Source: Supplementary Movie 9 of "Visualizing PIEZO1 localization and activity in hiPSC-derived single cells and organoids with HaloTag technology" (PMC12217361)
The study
The authors edited human induced pluripotent stem cells (WTC-11) so that both copies of the mechanically activated channel PIEZO1 carry a HaloTag at the cytosolic C-terminus, near the pore. They differentiate these cells and image the channel with HaloTag dyes.

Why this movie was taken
It is meant to record a channel punctum's position and activity together. A live endothelial cell was labelled with JF646-BAPTA, a dye that fluoresces more when it binds calcium, and filmed by TIRF microscopy at 200 frames per second. No drug treatment is stated for this movie. Left: a small, pixelated region in greyscale, with a green dot at the punctum's centroid and a green line for its track; clock in seconds, about 0.03 to 14.16 s; scale bar 300 nm. Right: a green trace of fluorescence (camera units, from a 3 x 3 pixel region) against time in seconds, drawn as the movie plays. Positions and intensities are interpolated over short gaps in detection.

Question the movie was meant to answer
How do the position and the calcium-dependent fluorescence of a single PIEZO1 punctum behave over time?

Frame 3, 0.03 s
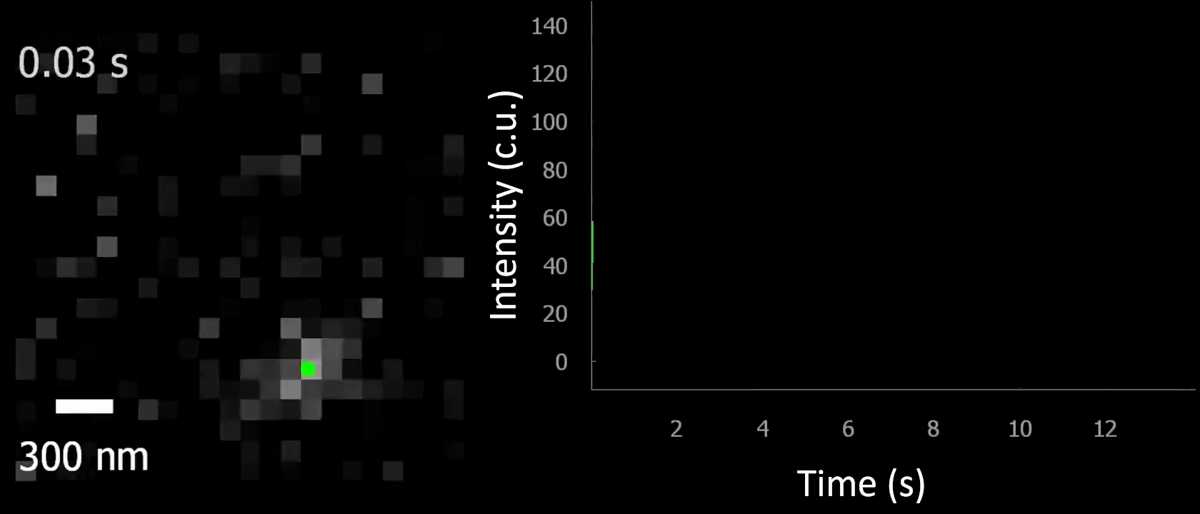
PIEZO1 is a trimeric channel in the endothelial plasma membrane that converts membrane tension into cation entry, including calcium. In vessels it helps endothelial cells sense blood flow; in a cell adhering to glass, earlier work links its openings to traction forces from the cell's own actomyosin. Here each subunit carries a HaloTag on its cytosolic end near the pore, so a trimer can hold up to three JF646-BAPTA molecules. Calcium entering through an open pore should reach the dye at high local concentration and brighten it, then disperse and be buffered within milliseconds of closure. Because the channel can also diffuse in the membrane, following one punctum by TIRF tests whether mobility and activity vary together.

At this first moment the punctum is already detectable at the cell's basal membrane, as a small diffraction-blurred cluster above scattered noise, so its dye is emitting some signal. The opening stub of the trace spans roughly 30 to 60 camera units over a few 5 ms frames. Without a baseline, that could be modest calcium binding, the dye's residual calcium-free fluorescence, or photon noise, so I can't call the channel open or closed. No path has built up yet, so its mobility is also unknown.

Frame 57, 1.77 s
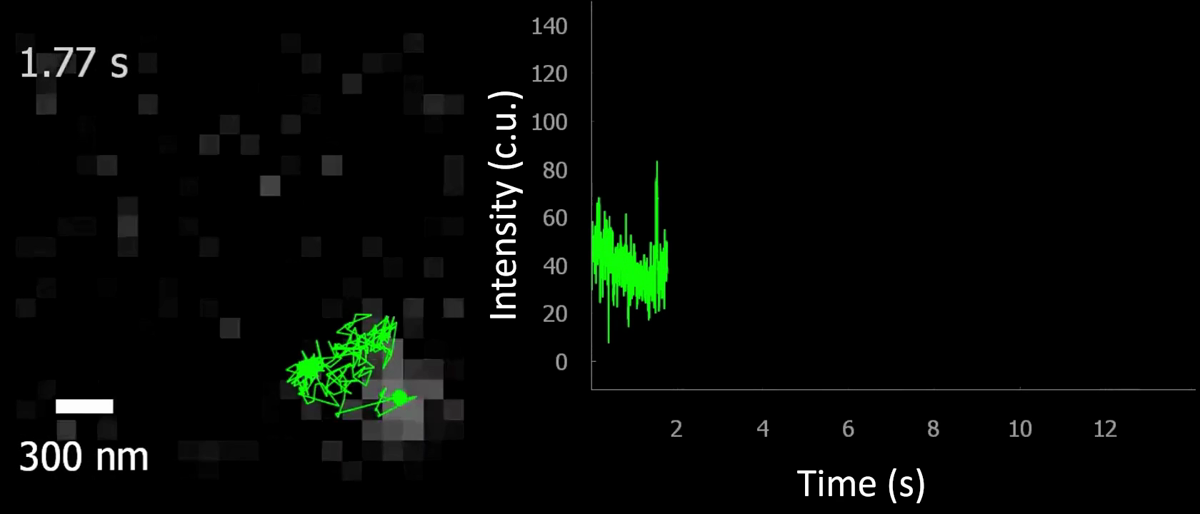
The PIEZO1 punctum changes from nearly stationary to mobile. For about 0.9 s its centroid jitters within roughly 100-200 nm, partly from localization error. It then wanders with reversals, ending about 500 nm from its start, which fits diffusion better than directed transport. The channel was probably held transiently, perhaps by cytoskeletal or adhesion contacts or a membrane compartment, and then released, though no such structure is labelled here.

Its fluorescence sags gradually from about 45-50 to 30-35 camera units, starting before the punctum leaves. Less calcium at the pore, bleaching, or slight retreat from the TIRF field could each explain this. Near 1.5 s, already mobile, it flashes to about 83 units and falls back within roughly 30-60 ms. That brevity suits a short opening loading the dye with calcium, so mobility may not preclude activity. But JF646-BAPTA also blinks reversibly on a HaloTagged calcium channel [PMC13192893], so a second dye on the punctum emitting briefly could look the same. A passing emitter could too: near 1.2 s a separate spot lights up about 1.6 µm away and is gone by the next frame. One flash during movement does not show that movement and gating are linked.

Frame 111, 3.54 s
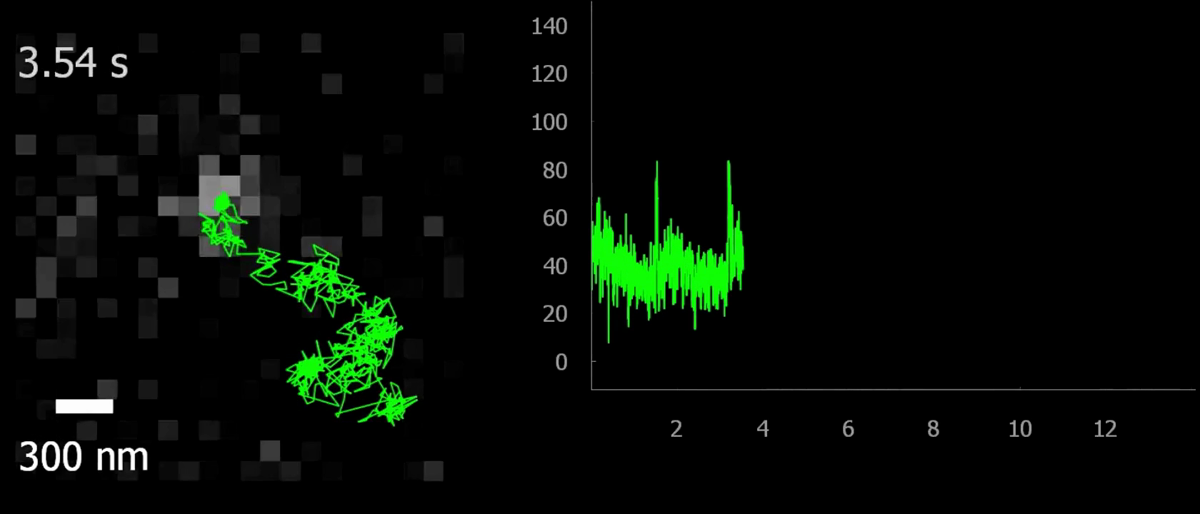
The PIEZO1 punctum pauses again, then travels much farther, ending about 1.4 µm from where it was at 1.77 s. It stays within roughly 200 nm until about 2.1 s, crosses back past its earlier territory by 2.35 s, and works its way into new membrane through local jittery patches joined by sparser stretches. This resembles diffusion with brief trapping, perhaps by cortical actin compartments. The net drift is persistent, but one short track cannot exclude membrane flow or transport.

The dye's signal recovers to about 40-45 camera units near 2 s, then eases to about 35, so irreversible bleaching alone cannot explain the earlier sag. Near 3.2 s the punctum flashes to about 83 units again, drops within about 0.1 s, and remains somewhat brighter afterwards. A second flash of similar height makes isolated noise less likely and fits repeated calcium entry, but a second dye briefly leaving its dark state would also give flashes of repeatable height. Both flashes occurred during mobile phases, so if they are openings, immobilization is not required. A nearby emitter or a change in membrane height remains possible.

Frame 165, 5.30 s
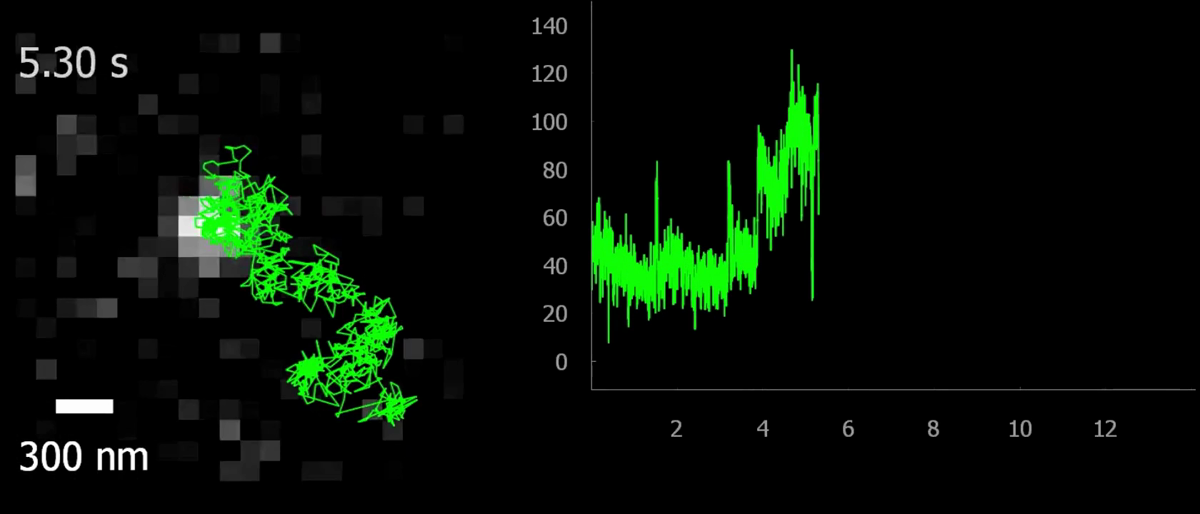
The PIEZO1 punctum enters a sustained bright state, which could be prolonged or rapidly repeated opening that keeps its dye loaded with calcium. It stays near 40-45 camera units until about 3.9 s, jumps to 80-100 within about 50 ms, sags to about 70, then climbs to roughly 95-100 with a peak near 130 around 4.7 s. The abrupt first step disfavours slow membrane approach. But the signal roughly doubles, so a second dye leaving its dark state, or a second punctum joining, would produce a similar step; the movie does not separate these from gating, and the levels don't establish subunit states. Near 5.15 s, the signal plunges for under 0.1 s to about 25, at or below the pre-episode level, before recovering. The punctum itself dims then, so this is a short closure or dye blinking rather than only a tracking lapse.

The bright punctum remains mobile, moving several hundred nanometres and back, but ends only 50-200 nm from its 3.54 s position. This retracing weakens the earlier suggestion of transport or flow and favours locally confined diffusion. High signal thus accompanies both movement and the tighter jitter near the end.

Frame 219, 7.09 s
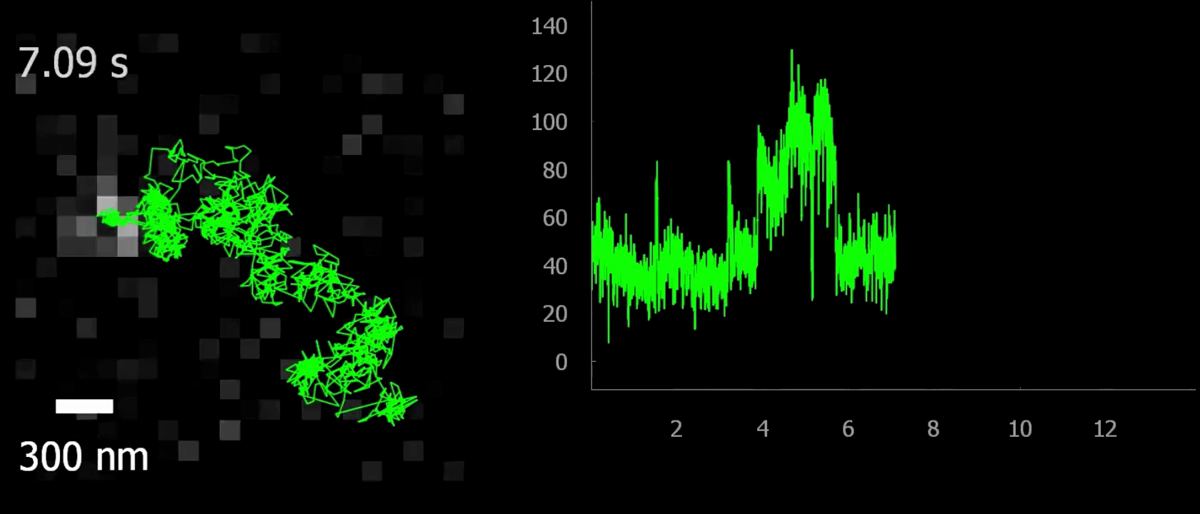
The PIEZO1 punctum leaves its bright state, either because the channel closed and its dye lost calcium or because one of its dyes went dark. After recovering to about 100-118 camera units, the signal drops near 5.7 s, within about 0.1 s, to roughly 40-45, ending a bright episode of about 1.8 s. It settles near the pre-episode level and stays there, so the punctum still carries fluorescent dye. That level could be residual dye fluorescence plus resting calcium on a closed channel, or one dye still emitting in calcium. A second punctum that had joined and then bleached or left remains possible, although no bright neighbour is seen separating.

The punctum hops about 250 nm into a compact new patch near 5.4 s while still bright, and dims there about 0.3 s later. It stays mostly in that patch until about 6.5 s, confined more tightly than during most of the bright episode, makes a loop of about 300 nm and returns, then steps a further 200-250 nm outward. Dimming therefore follows entry into confinement rather than coinciding with it. With one such event, neither a link between trapping and signal loss nor chance can be excluded. The patch-and-hop pattern again fits transient confinement, though its barrier or tether is unseen.

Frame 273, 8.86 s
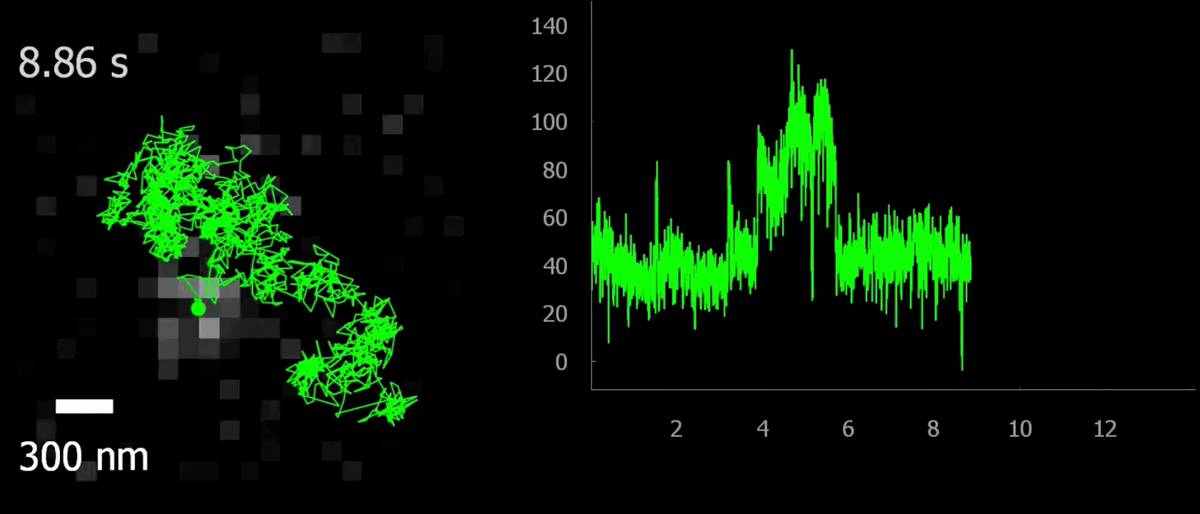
The PIEZO1 punctum becomes more mobile again while its signal stays at the lower level, so it diffuses without any sign of a new sustained opening. Within about 0.3 s it moves roughly 600 nm, then turns back and spends most of the next second roaming a territory several hundred nanometres across, much of it already visited. By 8.55 s it has crossed into older ground, and by 8.86 s it has moved roughly 500 nm further into new membrane. These reversals, followed by an exit, fit diffusion in a leaky compartment.

The dye's signal holds near 40-50 camera units with no flash like those at 1.5 and 3.2 s. Substantial movement therefore does not by itself bring a detectable rise in calcium signal, although the steady level alone cannot show that the channel is closed. Near 8.65 s the signal briefly drops to about zero and the punctum disappears from its patch, then both return. On a HaloTagged calcium channel, closure leaves residual JF646-BAPTA fluorescence whereas blinking takes it fully dark [PMC13192893], so blinking or brief retreat from the TIRF field is likelier than gating or a tracking lapse.

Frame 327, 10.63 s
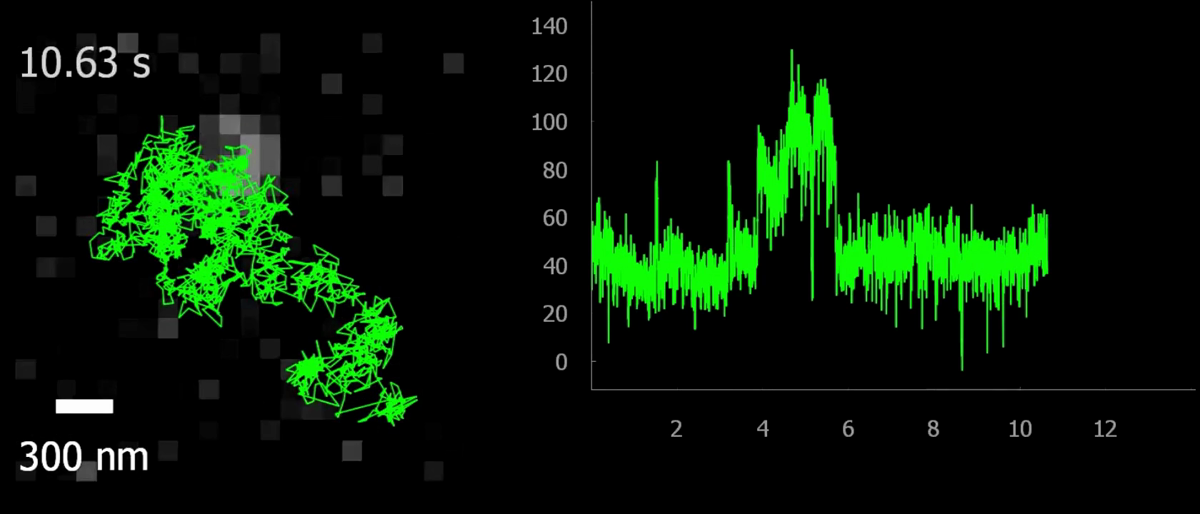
The PIEZO1 punctum turns back into membrane it has already explored, and its signal stays at the lower level, so nothing marks a change in channel activity while it diffuses. For about 0.6 s it lingers in the newly entered patch, roughly 300 nm across. It then crosses to one edge of its older territory by 10.04 s, moves about 700 nm to the opposite side within 0.3 s, and slows there. The exit in my last note was therefore only a brief excursion. The roughly micrometre-wide area it revisits could be a weakly bounded domain containing smaller, transient traps, although a random walk can also retrace itself by chance.

The dye's signal stays near 40-45 camera units without a flash, even during that fast crossing, so fast movement again brings no detectable rise. Two single-spike dips toward zero resemble the one at 8.65 s and again suit blinking. The slight rise after 10.3 s is too small to call an opening.

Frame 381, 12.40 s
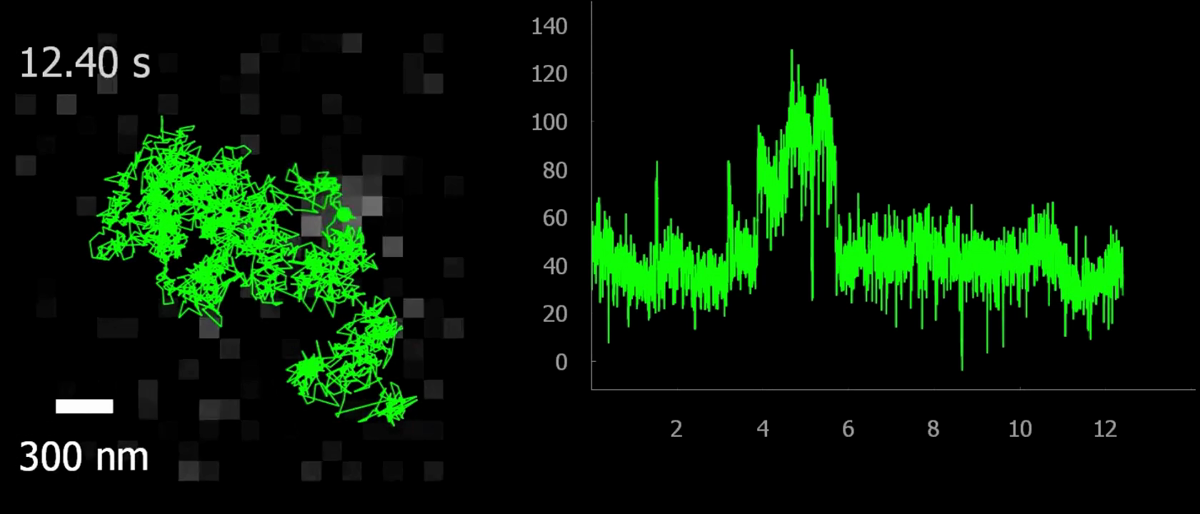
The PIEZO1 punctum leaves the roughly micrometre-wide area it had been revisiting, still without a sign of sustained opening. By 11.21 s it has moved about 700 nm back toward its starting region, along the narrow stretch it crossed earlier. It turns aside into fresh membrane, jitters there until about 11.8 s, then moves about 400 nm to another patch and partly returns. Any boundary around the old area is therefore leaky, and this exit lasts longer than the last one. Diffusion with brief trapping still suffices.

Its signal slides from about 45 to 30 camera units between roughly 10.8 and 11.3 s, stays low, then recovers to about 40-45 by 12.2 s. Recovery rules out bleaching alone, and the slow slope fits a small change in membrane height, resting calcium or focus better than one gating step. The punctum was similarly dim, near 34 units, when it first passed along this route before 3 s, so the membrane probably sits slightly farther from the glass there. No flash accompanies these movements. Near 12.1 s a separate spot appears roughly 550 nm away for a single frame, which shows that brief emitters do pass close to this punctum.

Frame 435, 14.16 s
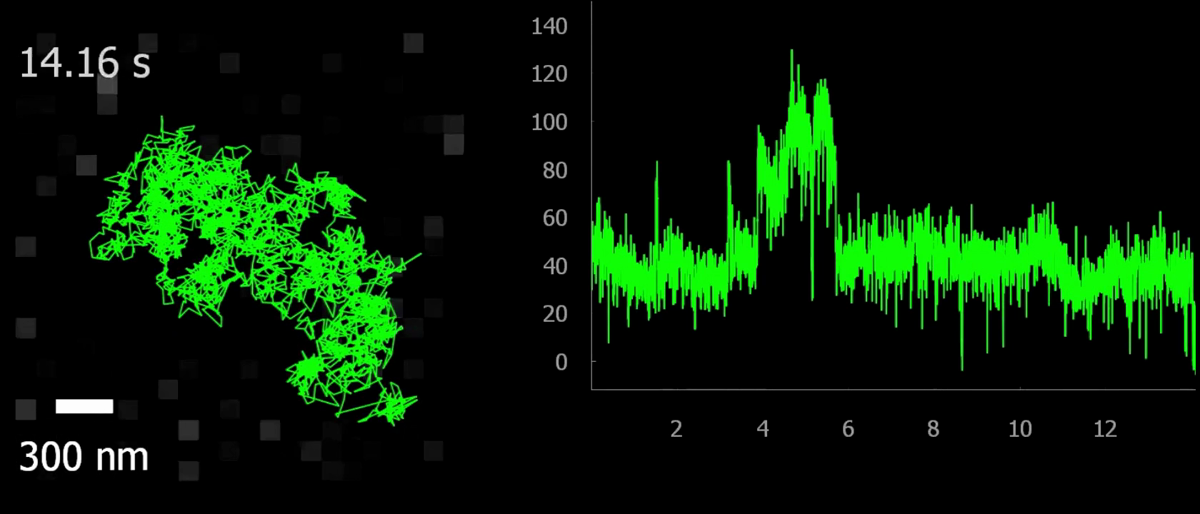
The PIEZO1 punctum diffuses back into membrane it occupied in its first seconds, then its signal is lost. It recrosses its older territory, reaches the early area by 13.29 s, about 670 nm from where it was at 12.40 s, and wanders there over several hundred nanometres. Returning after more than 10 s again favours diffusion through leaky compartments over steady transport.

The dye's signal stays mostly near 35-45 camera units, with brief dips, so there is no sign of a new bright episode. Near 13.9 s it drops almost to zero and recovers within about 0.1 s, as blinking would. From about 14.04 s the punctum is no longer distinguishable, and its signal falls to about zero until the movie ends. Closure should leave residual fluorescence, so bleaching of the last dye, a long blink or departure from the TIRF field is likelier. The final outward spur of the track may be mislocalization in noise.

Overall, this punctum had one long bright episode and two flashes, and it moved whether bright or dim. Whether the brightenings are openings or dye photophysics is unsettled, so how mobility relates to activity cannot be decided from this track.

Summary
PIEZO1 turns membrane tension into cation entry. Here each subunit's HaloTag can hold a calcium-sensitive dye near the pore, so a rise in the punctum's fluorescence may report calcium entering through it, although this movie has no drug or calcium-free control and JF646-BAPTA also blinks on and off by itself [PMC13192893]. The punctum lay almost still for about 0.9 s, then wandered over roughly 1.5-2 µm of the endothelial cell's basal membrane, lingering in small patches and hopping between them. Its signal mostly sat near 30-50 camera units. It flashed to about 83 near 1.5 and 3.2 s, then stayed bright from about 3.9 to 5.7 s, mostly at 70-118 with a peak near 130. Prolonged or repeated opening could do this, and so could a second dye switching on. From then until about 14 s it stayed at the lower level, with brief dips to near zero, while roaming back through older territory and, by 13.3 s, its early area. The signal then vanished at about 14.04 s, probably through bleaching, blinking or departure from the TIRF field.

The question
The movie answers this partly. The PIEZO1 punctum's position changes by what looks like diffusion with brief confinement, while its fluorescence alternates between a low level and brief or sustained bright states. The two are not locked together: the punctum moved during the bright episode (3.54 to 7.09 s frames) and travelled widely while dim (7.09 to 14.16 s). It dimmed near 5.7 s about 0.3 s after entering a tight patch, where it mostly stayed until about 6.5 s, so some coupling is not excluded. Yoda1 raises and GsMTx-4 lowers the share of mobile PIEZO1 in fibroblasts [PMC12820997]. The movie does not show that every brightening is a gating event, that the low level means a closed channel, how many channels or dyes the punctum contains, or whether weak coupling exists. One track with only three bright events cannot settle those points.

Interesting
1. The punctum was bright in membrane that it occupied or later revisited while dim (7.09 and 10.63 s frames). This argues against a fixed activity hotspot or a membrane height effect as the cause of the bright episode; local tension or the dye's own state may have changed instead. By contrast, the small sag to about 32-34 units recurred each time it passed along one stretch, which does suit membrane height. Moderate confidence. Image many tracks alongside a tension or traction reporter.

2. The bright episode lasted about 1.8 s and the signal roughly doubled. PIEZO1 currents often inactivate within tens of milliseconds when overexpressed, but native PIEZO1 in mouse endothelium lacks that inactivation [PMC7539531], so a long opening is plausible here. Repeated openings, a second dye leaving its dark state or a second punctum joining would look similar. Low confidence in choosing among them. Compare calcium-free medium, GsMTx-4 and Yoda1, record blinking in calcium-saturated permeabilized cells, and use a calcium-insensitive HaloTag dye to control for punctum number.

3. The punctum lingered in patches a few hundred nanometres wide, then hopped. Cortical actin, adhesions or lipid domains might confine it, but chance retracing is possible. PIEZO1 in red blood cells also shows confined motion at short times and hopping at long times [PMC9750178]. Low to moderate confidence. Compare many tracks with simulated diffusion, label actin and adhesions, and disrupt actin with latrunculin.

